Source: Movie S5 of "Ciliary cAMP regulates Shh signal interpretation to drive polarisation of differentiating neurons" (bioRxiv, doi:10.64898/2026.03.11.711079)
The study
The authors film newborn neurons in living slices of chick embryo spinal cord, and test how the Shh modulators Smo and GPR161, both found in the primary cilium, relate to ciliary cAMP, Gli activity, actin and axon formation.

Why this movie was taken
It is the GPR161 knockdown condition; a luciferase RNAi movie is its control. Neural tubes were electroporated with shRNA constructs against GPR161, which also express RFP (magenta, marks transfected cells), with mRNA for the cilium-targeted cAMP sensor cADDis (green, dimmer when cAMP rises), and with Neurogenin-2 to promote differentiation. Left panel: merge; right panel: cADDis alone. Widefield z-stacks, sections 1.5 µm apart; the methods give 10 min intervals for imaging other than F-actin. The printed clock runs from 0:00 to 4:50, read as h:min since the text states 5 h of imaging. No scale bar is visible in the frames shown.

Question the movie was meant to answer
How does the cADDis signal in the primary cilium behave over time in a differentiating neuron with GPR161 knocked down?

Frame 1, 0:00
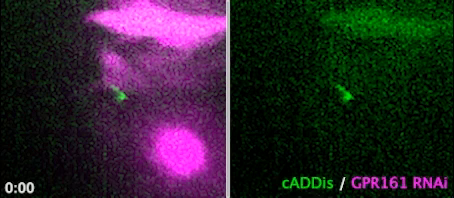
The primary cilium of a differentiating spinal neuron is a tiny signalling compartment, with cAMP controlled partly apart from the cell body. GPR161 is a Gs-coupled receptor with high constitutive activity (PMC10516915); the cAMP it drives activates PKA, which favours Gli repressor formation. In the classical scheme Shh brings Smo into the cilium and GPR161 leaves, lowering cAMP so that Gli activators can form (PMC7017137). Newborn chick spinal neurons depart from this: GPR161 is absent from the cilium of almost all neurons still attached apically, but both Smo and GPR161 accumulate in the remodelled cilium as the cell retracts, when Gli activity is off (PMC7252506). GPR161 is therefore a candidate source for a cAMP rise at this stage, and its loss should keep cADDis from dimming.

At the start, one cilium carries clear cADDis signal, as a short rod brighter at its free end, so it is assembled and contains sensor not fully quenched by cAMP. It abuts the tip of a weakly RFP-positive process or cell, probably its owner. Neighbouring cells, one elongated and one rounded, express much more RFP; the elongated one also has faint diffuse signal in the sensor channel, perhaps unlocalised sensor or bleed-through. RFP reports transfection, not how much GPR161 remains. A single intensity cannot give absolute cAMP, since sensor amount and focus also matter; this is the baseline for later change.

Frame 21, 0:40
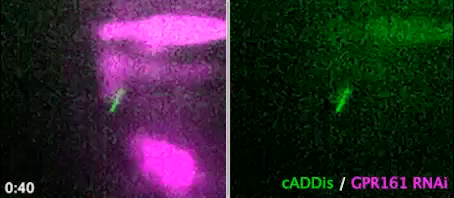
The cilium keeps its cADDis signal through these 40 minutes while swinging about its attachment, so the frames give no sign of a sustained cAMP rise. It looks compact and hooked at 0:10, long and thin at 0:20, then shorter as it pivots to point the opposite way sideways by 0:40. The thin 0:20 view looks fainter per unit length, but the signal recovers as the orientation changes, so tilt and focus explain this better than a brief cAMP pulse. The bright end at 0:00 was therefore probably a bent or foreshortened shaft, not a local cAMP difference.

One end stays at the tip of the weakly RFP-positive process throughout, strengthening the case that this cell owns the cilium. Primary cilia generally do not beat; the swing probably reflects movement of the cell tip and basal body, or pushing by neighbours, which also change shape. Persistent signal fits loss of GPR161's cAMP drive, but 40 minutes without the control cannot establish it.

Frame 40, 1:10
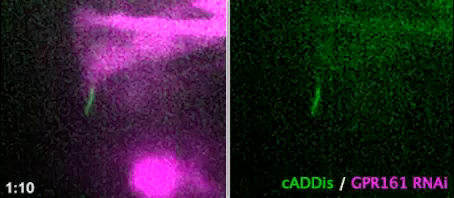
The cilium stays assembled and cADDis-positive, but its signal weakens through this half hour. It is bright at 0:50 and 1:00, then dimmer at 1:10 as it swings to a steeper angle, with about a quarter less total signal than at 0:50. Its projected length hardly changes, so tilt does not explain the loss. The elongated neighbour's diffuse signal and the surrounding haze in the sensor channel fade over the same time, which favours focus or bleaching over an event confined to the cilium, but a modest cAMP rise would look the same. Recovery would argue against bleaching; dimming of the cilium alone would favour cAMP.

The weakly RFP-positive process meanwhile becomes a wedge tapering to the cilium's attached end, and the two shift together. This strengthens the case that this cell owns the cilium, with the basal body probably anchored at its tip. Cytoskeletal remodelling of the tip could therefore carry and reorient the cilium, without the axoneme itself beating. The strongly RFP-positive neighbour moves away from the cilium and becomes more compact, leaving a faint extension to one side; nothing here shows that it is dividing.

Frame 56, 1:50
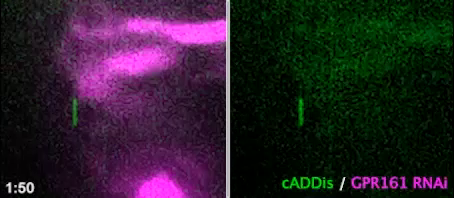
The cilium stays assembled, but its cADDis signal does not return to its earlier strength, so a modest cAMP rise cannot be dismissed. The signal is patchy and weakest at 1:30, compact and blurred at 1:40, then a sharp, straight rod at 1:50. That is a recovery only to about the 1:10 level: at 1:50 the rod is long and sharp, yet carries about a third less total signal than at 0:50. Tilt would have shortened it and defocus would have blurred it, so neither fully accounts for the weaker signal; bleaching or a small, steady cAMP rise remain possible. The rebound from 1:30 shows that focus also contributes. The beaded look at 1:30 is gone by the next time point, so it is not evidence of separate cAMP domains.

The cilium swings past its earlier slant and straightens, always extending from the tip of the weakly RFP-positive process. That tip changes from a narrow taper to a blunter end, with the cilium at its edge, while a brighter elongated region becomes distinct behind it, possibly the cell's thicker part coming into focus or an overlapping cell. Remodelling of the tip probably reorients the basal body and the cilium with it. The rounded neighbour moves still farther away.

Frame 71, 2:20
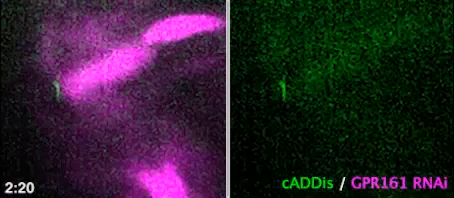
The cilium's total cADDis signal falls stepwise to its lowest value so far, so a rise in ciliary cAMP is a live possibility. The cilium is slanted at 2:00, short and bright at 2:10, then thin, hooked and dimmer at 2:20. The bright look at 2:10 is compaction, with the sensor packed into half the earlier length while the total still drops. At 2:20 the rod lengthens again without regaining signal, leaving less than half the first-hour average, so tilt alone does not explain it. The elongated neighbour's diffuse signal in the sensor channel is also fading, so focus or bleaching may contribute; following time points must decide.

The cell body meanwhile appears to extend almost to the cilium-bearing tip. The RFP-rich region behind the tip joins the blunt end by 2:10, and by 2:20 they form one thick, continuous body with the cilium at its leading edge. This favours the brighter region having been the owner's own thicker part, so "weakly RFP-positive" probably described only its thin or out-of-focus tip. Forward movement of the soma or cytoplasm, perhaps driven by actomyosin, could fill the tip, although a shift in focus could contribute. The neighbouring RFP-positive cells also change shape, so crowding may help reorient the cilium.

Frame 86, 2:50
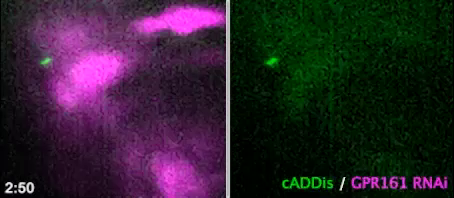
The cilium regains strong cADDis signal, so the dimming at 2:20 was not the start of a lasting cAMP rise. It is a straight, clear rod at 2:30 and 2:40, when its total signal has nearly doubled from 2:20 and approaches the first-hour average. The elongated neighbour's diffuse signal keeps fading, so the rebound is not a brightening of the whole field and bleaching cannot explain the dip; return to focus or a short cAMP pulse that ended could. At 2:50 the cilium is short, compact and brightest per unit area, but its total signal is lower, so tilt toward the viewer explains this better than a fall in cAMP. Shortening of the axoneme is possible, but one time point cannot show it.

The cilium also shifts away from the RFP-rich body, step by step, and ends beside a fainter, diffuse RFP-positive region. This weakens my 2:20 view that the body owns it: the owner may be a dimmer cell, or the same cell through a thin, out-of-focus tip. The body meanwhile shortens and rounds up, leaving a dimmer extension on its original leading side, which could reflect soma retraction or tilting in depth, though it is also blurrier. The adjacent elongated neighbour separates from it.

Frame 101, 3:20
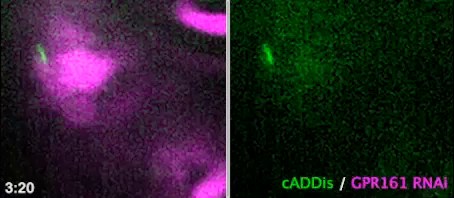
The cilium lengthens again in view and keeps a clear cADDis signal, so ciliary cAMP still shows no sustained rise at 3:20. It is short at 2:50 and 3:00, then a longer, slimmer, somewhat dimmer rod at 3:10 and 3:20. Sensor spread along a shaft turning back into the image plane explains this most simply. The compact 2:50 form was therefore probably foreshortened, not a shortened axoneme or a cAMP fall, since rapid regrowth within 20 minutes is less likely.

The cilium turns from lying sideways to upright, then leans with its lower end toward the RFP-rich body. That body becomes a compact wedge and then rounder, with a dimmer lobe below, while its faint RFP margin reaches the cilium's lower end by 3:20. This partly restores the case that it owns the cilium, through a dim or out-of-focus tip holding the basal body, but an overlapping cell remains possible. The elongated neighbour keeps moving away, perhaps reducing crowding.

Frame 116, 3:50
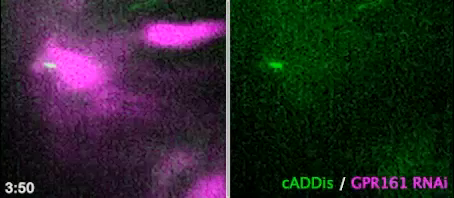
Ciliary cAMP still shows no sustained rise at 3:50, because the cilium keeps a strong cADDis signal while it turns again. The cilium goes from a slim, leaning rod to a bright round spot at 3:30, stays compact at 3:40, then lies sideways as a short rod by 3:50. Passing through an end-on view explains this best: the sensor stacks up in projection, so the 3:30 brightness need not mean cAMP fell. The rod is still shorter than at 3:20, so residual tilt or some real shortening remains possible.

The RFP-rich body rounds up, then elongates toward the cilium until its leading edge lies under it, with a dimmer extension trailing behind. This strengthens the case that it owns the cilium, although overlap in depth is not excluded. Soma advance toward the basal body, probably actomyosin-driven, could produce it. The elongated neighbour shifts back toward this cell, so its earlier retreat was not lasting.

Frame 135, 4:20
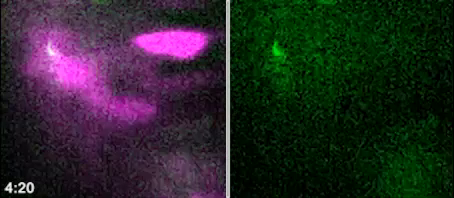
Ciliary cAMP still shows no sustained rise at 4:20. The cilium is a somewhat dimmer, leaning rod at 4:00, a longer, slightly curved one at 4:10, then a short, upright wedge with its strongest cADDis signal toward the cell body. Its total signal is about two-thirds of the first-hour average at 4:00 and is higher again by 4:20, so the dimming is not lasting. Regaining some length by 4:10 supports tilt at 3:50, but even then the rod reaches only about two-thirds of the projected length it often had in the first two hours. Persistent tilt could cause this; real shortening of the axoneme is also possible.

The RFP-rich body stays against the cilium but narrows and dims, while the faint extension opposite the cilium becomes a thin process at 4:10 and a thicker neck ending in a blunt lobe at 4:20. Cytoplasm moving into this process, or an early axon-like outgrowth, could explain it, but so could focus or an overlapping cell; one time point cannot identify an axon.

A second cADDis-positive cilium, glimpsed at the field's edge from 3:30, passes near the elongated neighbour at 4:00 and 4:10 without obvious surrounding RFP, so its owner and knockdown status are unknown.

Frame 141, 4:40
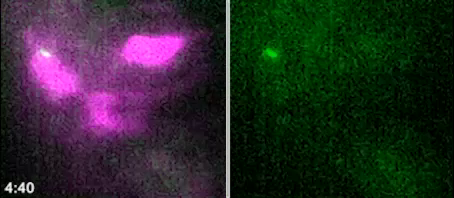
Ciliary cAMP still shows no sustained rise at 4:40, late in the recording. The cilium keeps clear cADDis signal as an upright rod at 4:30 and a short rod tipped sideways at 4:40, so the modest dimming around 4:00 did not progress. This is the pattern expected if GPR161 depletion removes a source of ciliary cAMP, but linking it to the knockdown requires the control.

The RFP-rich body rounds up beneath the cilium at 4:30, then elongates and carries it at its leading end by 4:40. Body and cilium change orientation together, strengthening the case for ownership and for a basal body anchored at that end. The body also looks brighter and sharper, so some of its apparent reshaping may be a return to focus.

The neck seen at 4:20 does not persist: the lobe becomes brighter, broader and separated from the body by a dim gap. This weakens my outgrowth idea and makes an overlapping cell more likely, although an out-of-focus connection remains possible.

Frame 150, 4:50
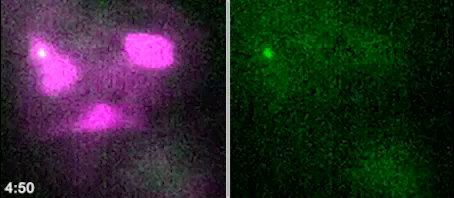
The recording ends with the cilium still assembled and cADDis-positive, so over 4 h 50 min this cell shows no lasting loss of sensor signal of the kind a strong, sustained cAMP rise should cause. The signal has not held perfectly: its total over the last hour averages about a quarter below the first hour, a drift that bleaching, focus or a small cAMP rise could each produce. At 4:50 the short sideways rod becomes a compact, bright spot, most simply an end-on view like that at 3:30, since its total does not rise as it brightens. Some shortening of the axoneme is not excluded, because the cilium has not shown its early length again.

The RFP-rich body now forms a rounded mass with a narrower knob, and the cilium lies over that knob instead of at its outer edge. This strongly supports ownership, with the basal body probably anchored in a protrusion that remodels and tilts the cilium. The separate lobe sharpens into a wedge with a wider gap to the body, favouring another cell over the outgrowth I suggested at 4:20. The elongated neighbour becomes more compact.

Persistent signal fits loss of GPR161-driven cAMP production, but one cilium viewed at changing angles cannot establish it without the luciferase control.

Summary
GPR161 drives cAMP production in the cilium, which activates PKA and favours Gli repressor formation. In newborn chick spinal neurons it enters the remodelled cilium as the cell retracts, together with Smo, while Gli activity stays off (PMC7252506). Depleting it should remove one source of a ciliary cAMP rise and keep cADDis, which dims as cAMP rises, bright. Here one differentiating cell keeps an assembled, cADDis-positive cilium from 0:00 to 4:50. Its total signal falls from 0:40, with a partial rebound at 1:40, to less than half the first-hour average at 2:20. It nearly doubles by 2:40, is close to the first-hour level at 3:20, and averages about a quarter below it over the last hour. The compact, bright forms at 2:50, 3:30 and 4:50 carry no extra total signal, so they are probably tilted or end-on views.

The cilium first extends from a weakly RFP-positive tip, and that tip remodels as the cilium swings. An RFP-rich body comes up behind it by 2:20, separates from it in view by 2:50, and lies against it again from 3:50. At 4:50 the cilium overlies a knob of that body. This supports ownership and a basal body anchored in a motile protrusion, although overlap in depth is not excluded. A neck-like link seen at 4:20 is gone by 4:50, so axon formation is not shown.

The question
In this cell the ciliary cADDis signal dips for about an hour, recovers and persists to the end, so the movie gives no sign of a strong, lasting cAMP rise. The rebound between 2:20 and 3:20 is the main evidence; it could be a return to focus or a real fall in cAMP. Nor does the total end above its start, so no net fall in cAMP is shown. Brightness per unit area does climb from 1:30 to 2:50, but it is higher when the cilium looks shorter, as tilt would produce. The movie answers the question partly. There is no reference signal inside the cilium, the haze around it roughly doubles, and bleaching, focus and sensor amount could hide modest changes. RFP does not measure remaining GPR161, and ownership remains an inference. The single luciferase cell does not settle it: its ciliary spot also fluctuates, almost vanishing near 2:50 and returning, stays visible to 4:20 and cannot be found at 4:30 and 4:40, by when the cell has a long axon. Loss from view could be quenching, focus or bleaching. Linking persistence to the knockdown needs matched measurements from many cells.

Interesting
First, the cilium repeatedly changes orientation as its cell's tip reshapes, swinging about 80 degrees between 0:20 and 0:40, and its projected length after 1:50 never regains the earlier maximum. Remodelling of the cytoskeleton around the basal body could turn it, and the axoneme may also shorten. I am fairly sure of the reorientation, but unsure of its cause and of any shortening. Labelling centrioles, axoneme, membrane and actin in fast 3D imaging, with mild myosin inhibition, would test this.

Second, the RFP-rich body approaches the cilium, separates and approaches again, ending with the cilium over its protrusion. The basal body may lead movements of the soma. In migrating mouse olfactory neuroblasts the centrosome and cilium move ahead of the nucleus, and GPR161 knockdown makes nuclear advances rarer (PMC12309678), so the knockdown itself might alter this. Confidence is low to moderate, because focus and overlap could mimic it. A nuclear marker with a centriole marker, tracked in 3D in knockdown and control cells, would show which moves first.

Third, the elongated neighbour's diffuse signal in the sensor channel halves by 1:50, is indistinguishable from its surroundings at 2:50 to 3:20, and partly returns by 4:50. Because it comes back, bleaching or loss of sensor is unlikely to be the whole cause; movement in depth or a reversible rise in cell-body cAMP could explain it. Its RFP is saturated in the display, so it cannot serve as a reference. Confidence is low. A cAMP-insensitive sensor with a reference fluorophore would separate these.

